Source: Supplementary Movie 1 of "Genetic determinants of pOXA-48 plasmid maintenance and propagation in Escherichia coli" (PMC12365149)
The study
The authors use transposon sequencing, gene deletions and microscopy to ask which genes of the conjugative carbapenem-resistance plasmid pOXA-48 matter for its maintenance and transfer in E. coli.

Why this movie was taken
To follow cells that receive pOXA-48 lacking orf20, a gene of unknown function predicted to encode an XRE-like transcriptional regulator. The plasmid carries the OXA-48 carbapenemase gene (ampicillin resistance) and sfGFP under a TetR-repressed promoter. Donors make TetR, so they are not fluorescent, and carry pOrf20, which supplies Orf20. Recipients are ampicillin-sensitive and make mCherry (red); without TetR, those that acquire the plasmid can also make sfGFP and appear yellow in the overlay. Left panel: recipients (R) with pOrf20. Right: recipients without pOrf20. Donors and recipients were mixed on a filter for 4 h, then imaged in a microfluidic chamber at 37 °C under constant flow of medium with ampicillin. One frame every 10 min, 0 to 130 min on the printed clock. Fluorescence is overlaid on a greyscale image. Scale bar 10 µm.

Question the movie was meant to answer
How do recipient cells, with or without their own source of Orf20, fare over time under ampicillin after mating with donors of the orf20-deleted plasmid?

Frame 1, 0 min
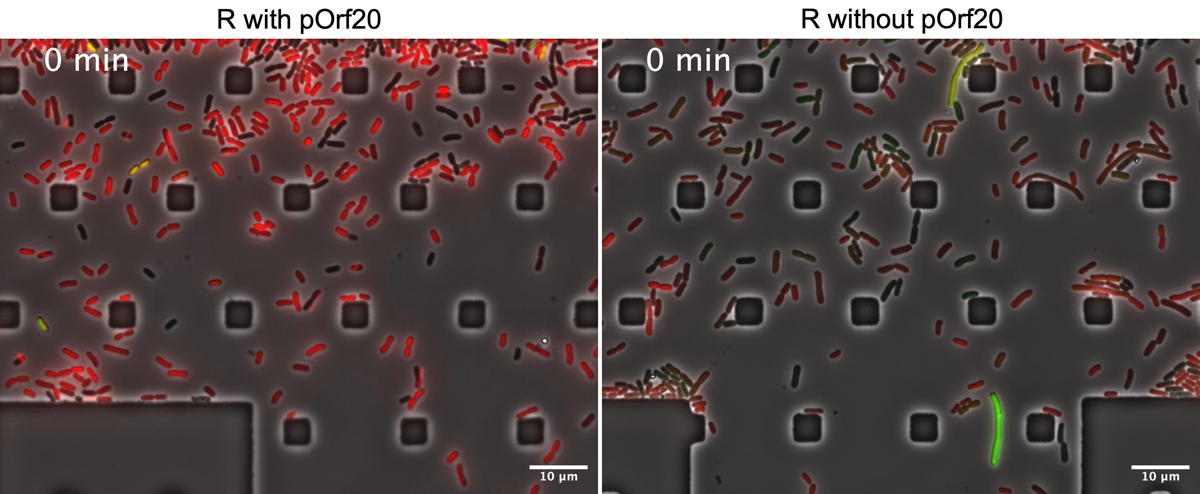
This is a mating between two E. coli populations. Donors pass pOXA-48 as single-stranded DNA through a type IV secretion apparatus, and the recipient rebuilds the double strand and begins expressing its genes. A recipient lacks TetR, so the incoming plasmid can make sfGFP, and OXA-48 should hydrolyse ampicillin in its periplasm. Plasmid-free recipients have no such protection: ampicillin blocks the transpeptidases that crosslink their wall, so growing cells should eventually lyse. The experiment asks whether a transconjugant needs Orf20 already in its cytoplasm. If Orf20 is a repressor, as predicted, a plasmid arriving without it might express harmful genes unchecked.

Nearly all cells are still intact, so ampicillin killing has barely begun. mCherry recipients mix with dark, presumably donor, cells. Among recipients with pOrf20, the few sfGFP-positive transconjugants are short rods, some apparently dividing. Without pOrf20, the two brightest sfGFP cells are filaments several times normal length, which have kept elongating without separating. They probably formed during the 4 h mating, hinting that division fails when the plasmid enters without Orf20. However, some recipients with little sfGFP are also long here, and weak sfGFP-channel signal in many other cells could be background, so it does not by itself show acquisition.

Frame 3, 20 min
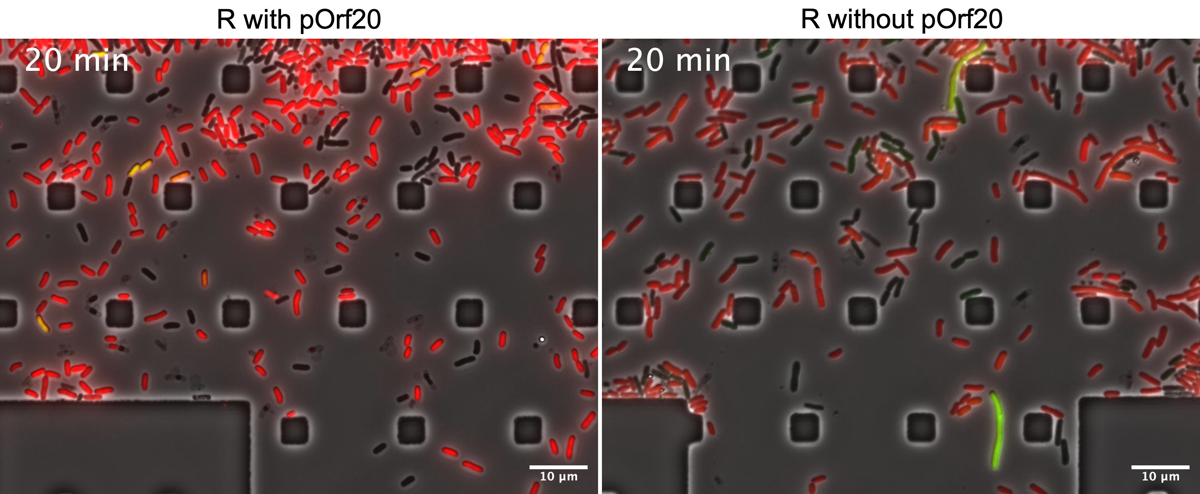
Ampicillin has begun killing cells. Between 10 and 20 min, pale, broken remnants appear where intact cells had been, in both populations but more obviously among recipients with pOrf20. In one small group there, an mCherry recipient has collapsed into fragments. This fits lysis of plasmid-free recipients, whose wall is still being cut for growth but no longer crosslinked; the delay probably reflects drug arrival and time to accumulate damage. Most recipients are still intact, and dark, presumably OXA-48-protected donors largely persist.

Surviving recipients brighten in mCherry, perhaps because flowing, oxygenated medium restores synthesis and chromophore maturation after the crowded filter. That would also shift transconjugants with pOrf20 from yellow toward orange without plasmid loss. They remain intact, short rods.

Without pOrf20, both bright filaments survive; the lower one lengthens slightly without separating, so its division defect persists under the drug. Faint sfGFP-channel signal in dark donor-like cells too supports background or leaky repression.

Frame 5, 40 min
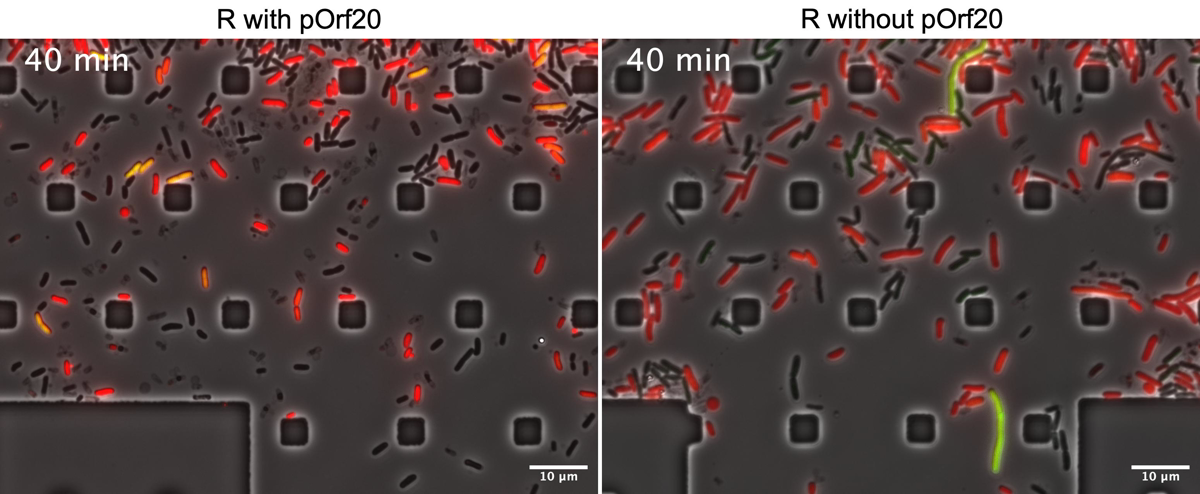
Ampicillin is now killing recipients on a large scale, fastest in the population with pOrf20. Between 20 and 40 min most of that population disappears: individual mCherry rods lose their signal within one 10 min interval and leave pale, shrunken ghosts, as expected when the wall ruptures and cytoplasm escapes. Some cells first bulge or round up, which fits membrane pushing through a weakened wall under turgor. Because emptied cells can briefly keep a dark outline, not every dark rod is a donor any more.

A few recipients with pOrf20 behave differently. One mCherry rod constricts, separates into two and shifts toward a mixed signal, consistent with sfGFP rising in a transconjugant. Established sfGFP-positive rods stay intact and some lengthen.

Without pOrf20, killing is slower, though some recipients, including long ones, lose mCherry. Many survivors meanwhile lengthen and thicken without separating, so they are growing rather than dormant; their wall still expands while division lags. Both sfGFP-bright filaments survive undivided. The fully visible one gains about 1 µm, from 13.6 to 14.6 µm, so it grows slowly rather than not at all.

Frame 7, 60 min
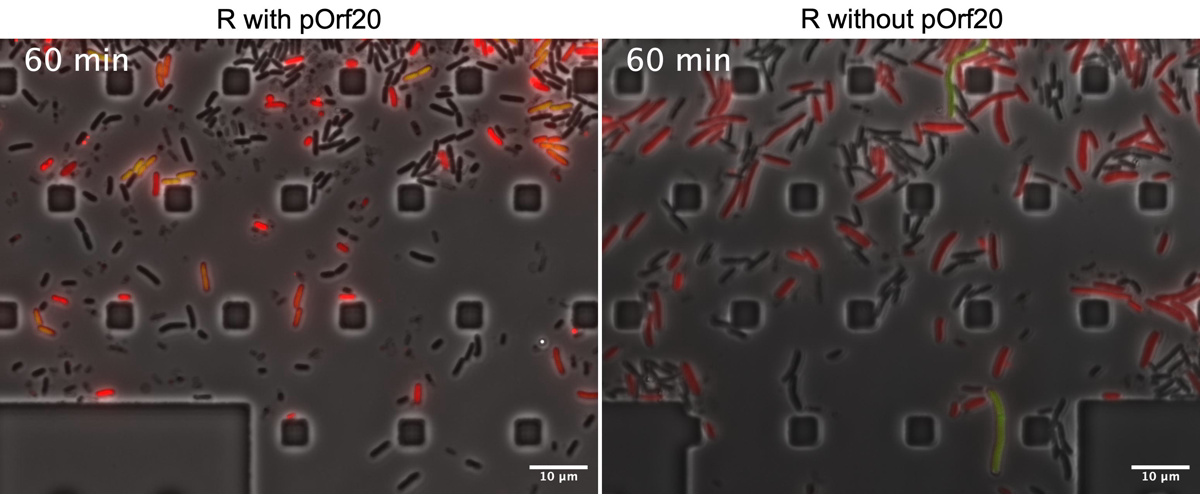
Transconjugants with pOrf20 are now growing and dividing under ampicillin, as expected if OXA-48 destroys the drug before it blocks wall synthesis. Between 40 and 60 min several sfGFP-positive rods lengthen and complete divisions: one beside a pillar is two cells by 50 min, and a group of three rods becomes five by 60 min as its sfGFP rises. The rod pair that had shifted toward a mixed signal also elongates, strengthening its reading as a transconjugant. Plasmid-free recipients around them keep vanishing into ghosts.

Without pOrf20, killing continues more slowly. A rounded recipient disappears by 50 min and others lose mCherry by 60 min. One rod acquires a small side bulge, which fits membrane pushing through a local wall defect. Surviving mCherry recipients keep elongating, one from about 5 to 7 µm, without separating.

Both sfGFP-bright filaments persist undivided, and the fully visible one barely lengthens in this interval. Nearby recipients and dark, donor-like rods do elongate, so poor medium supply is unlikely to explain its slow growth; a toxic effect of the plasmid entering without Orf20 is more plausible. Dimming at 60 min affects cells throughout, and the population without pOrf20 is also blurred, so it probably reflects imaging, not plasmid loss or falling expression.

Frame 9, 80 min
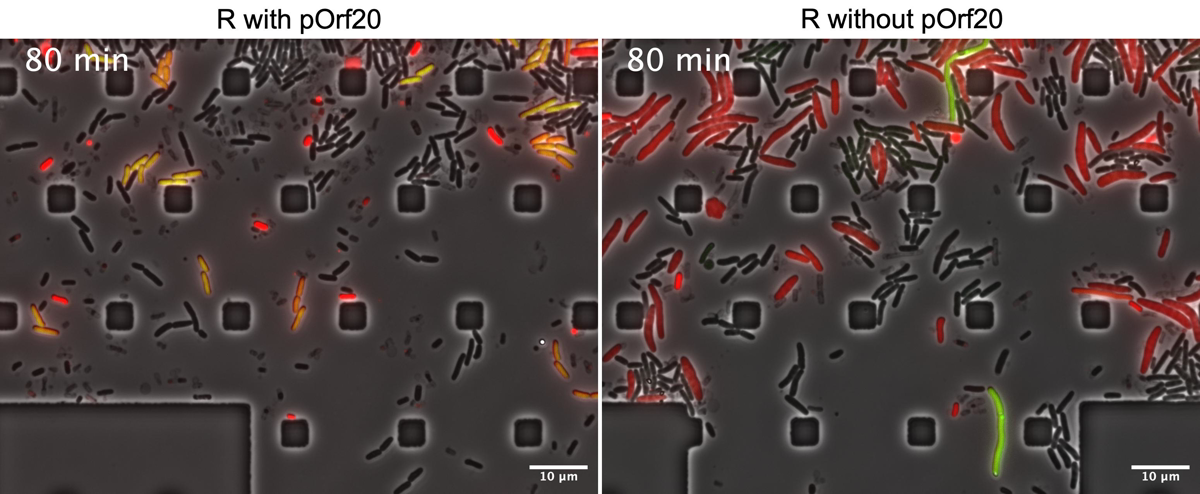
Recipients with pOrf20 that received the plasmid keep completing divisions under ampicillin, so their wall and septum synthesis evidently work, as expected with OXA-48 destroying the drug. An isolated sfGFP-positive rod has become two cells by 70 min, and the rod pair keeps elongating and forming new boundaries. Another recipient, whose sfGFP had been barely visible, becomes clearly positive and divides by 80 min, probably a late or slow-expressing transconjugant. Dark, donor-like rods multiply too.

Without pOrf20, ampicillin is breaching recipient walls. By 70 min a large mCherry sphere replaces long recipients beside a pillar, probably cytoplasm extruded through a wall breach; it crumples by 80 min. Other recipients lose mCherry abruptly, while survivors keep lengthening undivided. A faintly sfGFP-positive cell lacking mCherry also blebs, so not every dark cell is safe.

Both bright filaments survive undivided, the fully visible one reaching only about 15.7 µm. Their survival fits OXA-48 protection, yet they produce no daughters. The bright spots in that filament also stand out in the greyscale image, so they may be light-scattering inclusions rather than sfGFP concentrated there. Fluorescence and sharp outlines return together, confirming that the 60 min dimming was largely optical.

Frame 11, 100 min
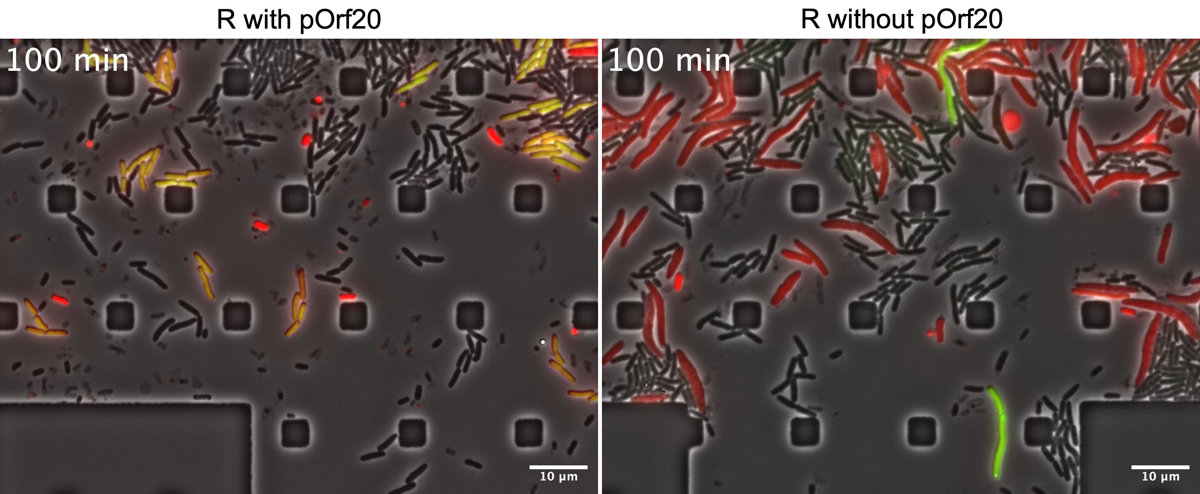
Recipients without pOrf20 now split between bursting and strong filamentation. A long, curved rod has extruded an mCherry-filled sphere by 90 min; by 100 min the sphere swells while the rod dims, so cytoplasm is being driven by turgor through a wall breach into a membrane-bound bleb. In other work ampicillin-treated E. coli likewise bulge, swell over minutes and then burst (PMC8372035). The older sphere beside a pillar is gone by 100 min, and the recipient touching the upper filament collapses by 90 min.

Many others elongate strongly and stay undivided: an isolated one grows from about 5 to 7 µm and one above the chamber wall from about 9 to more than 11 µm. Nearby donors may hydrolyse enough ampicillin to leave a dose that blocks septation before causing lysis, or such cells may carry the plasmid with little sfGFP; the movie cannot separate these.

Both sfGFP-bright filaments survive undivided. The fully visible one gains only about 0.6 µm while adjacent donors multiply, so it grows far more slowly than the mCherry-only filaments. With pOrf20, sfGFP-positive transconjugants keep lengthening and forming daughters, building small clusters, as the last mCherry-only rods fail to grow or disappear.

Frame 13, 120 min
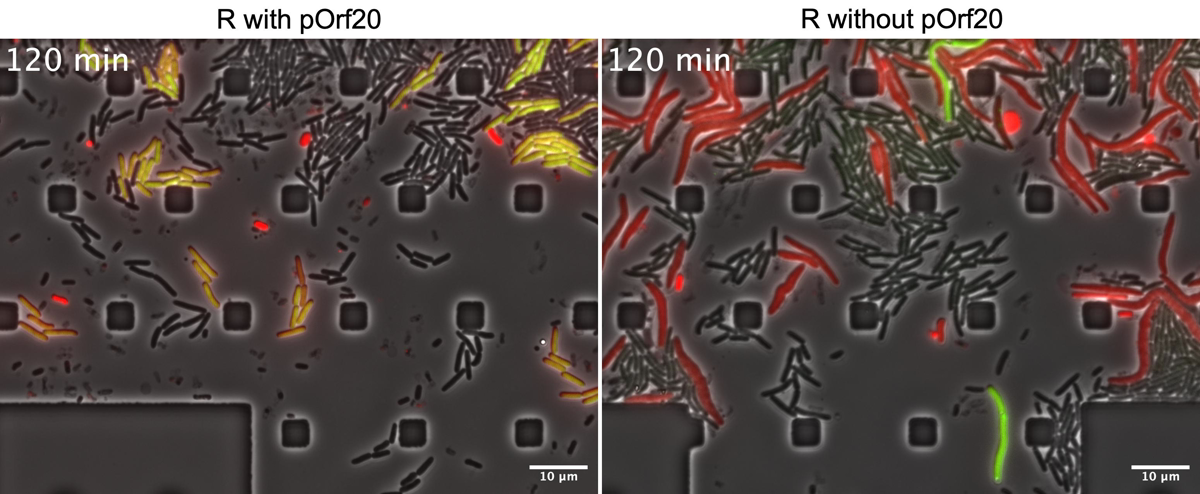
Transconjugants with pOrf20 are now founding expanding lineages under ampicillin. Between 100 and 120 min their sfGFP-positive clusters add and lengthen rods, and sfGFP-positive cell area grows by roughly 60%, while sfGFP rises relative to mCherry, as expected if plasmid-borne sfGFP accumulates while OXA-48 keeps wall synthesis running. Plasmid-free recipients contribute nothing: one mCherry-only rod beside a pillar disappears by 120 min.

Without pOrf20, recipients follow two courses. Some still lyse abruptly: a long curved rod loses its mCherry by 110 min and its dark shell by 120 min, and other long recipients go dark by 120 min. Others keep elongating without separating, so wall extension continues while division fails, consistent with a sublethal ampicillin effect on septation. Protection by donors alone now looks a weaker explanation, because recipients with pOrf20 died despite abundant dark, donor-like neighbours; drug exposure or strain differences may contribute.

Both sfGFP-bright filaments survive undivided. The fully visible one gains only about half a micrometre, reaching nearly 17 µm, while dark rods nearby multiply. Resistance may keep it intact, but slow wall growth would also make it less vulnerable to ampicillin, and it founds no lineage.

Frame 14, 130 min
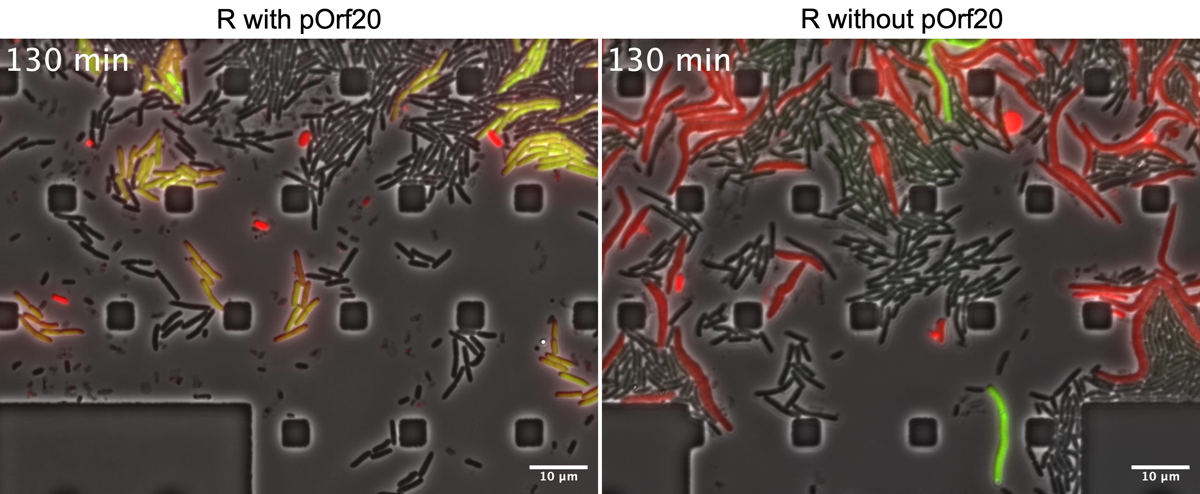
Over these last 10 min the two outcomes hold. Transconjugants with pOrf20 go on lengthening within their sfGFP-positive clusters, so protection and growth stay coupled, while the few bright mCherry-only remnants do not grow.

Without pOrf20, both sfGFP-bright filaments remain intact and undivided. The fully visible one is about 17 µm long and lengthens too little in 10 min to be sure, while donor-like rods multiply. Both filaments still carry mCherry at a level comparable to that of neighbouring recipients, although sfGFP dominates, so host protein synthesis has evidently not shut down. Their sfGFP level cannot be compared fairly with that of transconjugants with pOrf20, because here even TetR-making donors show signal in the sfGFP channel and there they do not. Orf20 may restrain harmful plasmid activity on entry, but two filaments cannot establish the mechanism.

Many mCherry recipients still elongate without dividing, bending as they push past neighbours and pillars. Lysis also continues: one long recipient beside a pillar that went dark by 120 min fades to a pale shell, and another newly loses its mCherry at 130 min. A visible lineage of sfGFP-positive cells thus arises only where recipients already carry pOrf20.

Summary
Conjugation delivers a plasmid whose OXA-48 can destroy ampicillin; growing recipients without it cannot crosslink new wall and should lyse. At 0 min most recipients are intact. With pOrf20, most mCherry recipients become ghosts between 20 and 60 min, while sfGFP-positive transconjugants lengthen, visibly divide by 40–60 min and build clusters by 130 min. Two small lineages doubled their cell area roughly every 30 min late in the movie.

Without pOrf20, two sfGFP-bright filaments are present from the start and neither is seen to divide, although part of one lies outside the field. The fully visible one lengthens slowly, from about 13 to 17 µm over 130 min, a pace that would need about 5 h to double its length. Dark, donor-like rods multiply around it, so the chamber supports growth. Many mCherry-positive, sfGFP-poor recipients elongate and widen without separating from about 40 min; others burst, some through blebs at 70–100 min.

OXA-48 plausibly keeps the filaments intact, but slow-growing cells also tolerate β-lactams, so intactness alone does not prove resistance.

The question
The movie answers partly. Transconjugants with their own pOrf20 survive and found growing lineages under ampicillin, shown clearly at 60, 80, 100 and 130 min. Without it, the two evident transconjugants persist as slow-growing filaments but produce no daughters, seen from 0 to 130 min. This supports a need for Orf20 in the recipient for normal growth and division after plasmid entry.

It rests on two filaments, already abnormal at 0 min, so neither plasmid entry nor the start of the defect was seen. Weakly fluorescent transconjugants could be missed. The movie does not show whether Orf20 represses a toxic gene or whether the filaments would recover.

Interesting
First, many sfGFP-poor recipients without pOrf20 outlast those with it and filament (40–130 min). They may face less effective drug, differ in strain background, or carry a poorly expressed plasmid. In other work, sensitive bacteria filament to varying degrees before β-lactam lysis, depending on strain, dose and growth conditions (PMC10333910). The difference is clear, its cause unknown. Test plasmid-free recipients with and without pOrf20 or empty vector at matched ampicillin doses, and label incoming plasmid DNA.

Second, the sfGFP-bright filament grows far more slowly than the sfGFP-poor filaments near it; an isolated one of these nearly doubles its length between 80 and 110 min. So its problem is not only blocked division, yet it keeps its mCherry. A toxic plasmid product, plasmid overreplication or SOS could explain this. Confidence is moderate for the growth difference, low for the cause, because one cell was measured. Measure many transconjugants, plasmid copy number, nucleoids and an SOS reporter.

Third, some surviving recipients with pOrf20 look mCherry-only at first and gain visible sfGFP at 30–60 min, while similar neighbours lyse. Resistance may precede visible sfGFP, perhaps because its expression or chromophore maturation lags. Confidence is moderate; late plasmid arrival remains possible. Track plasmid foci and sfGFP together, varying oxygen during mating.

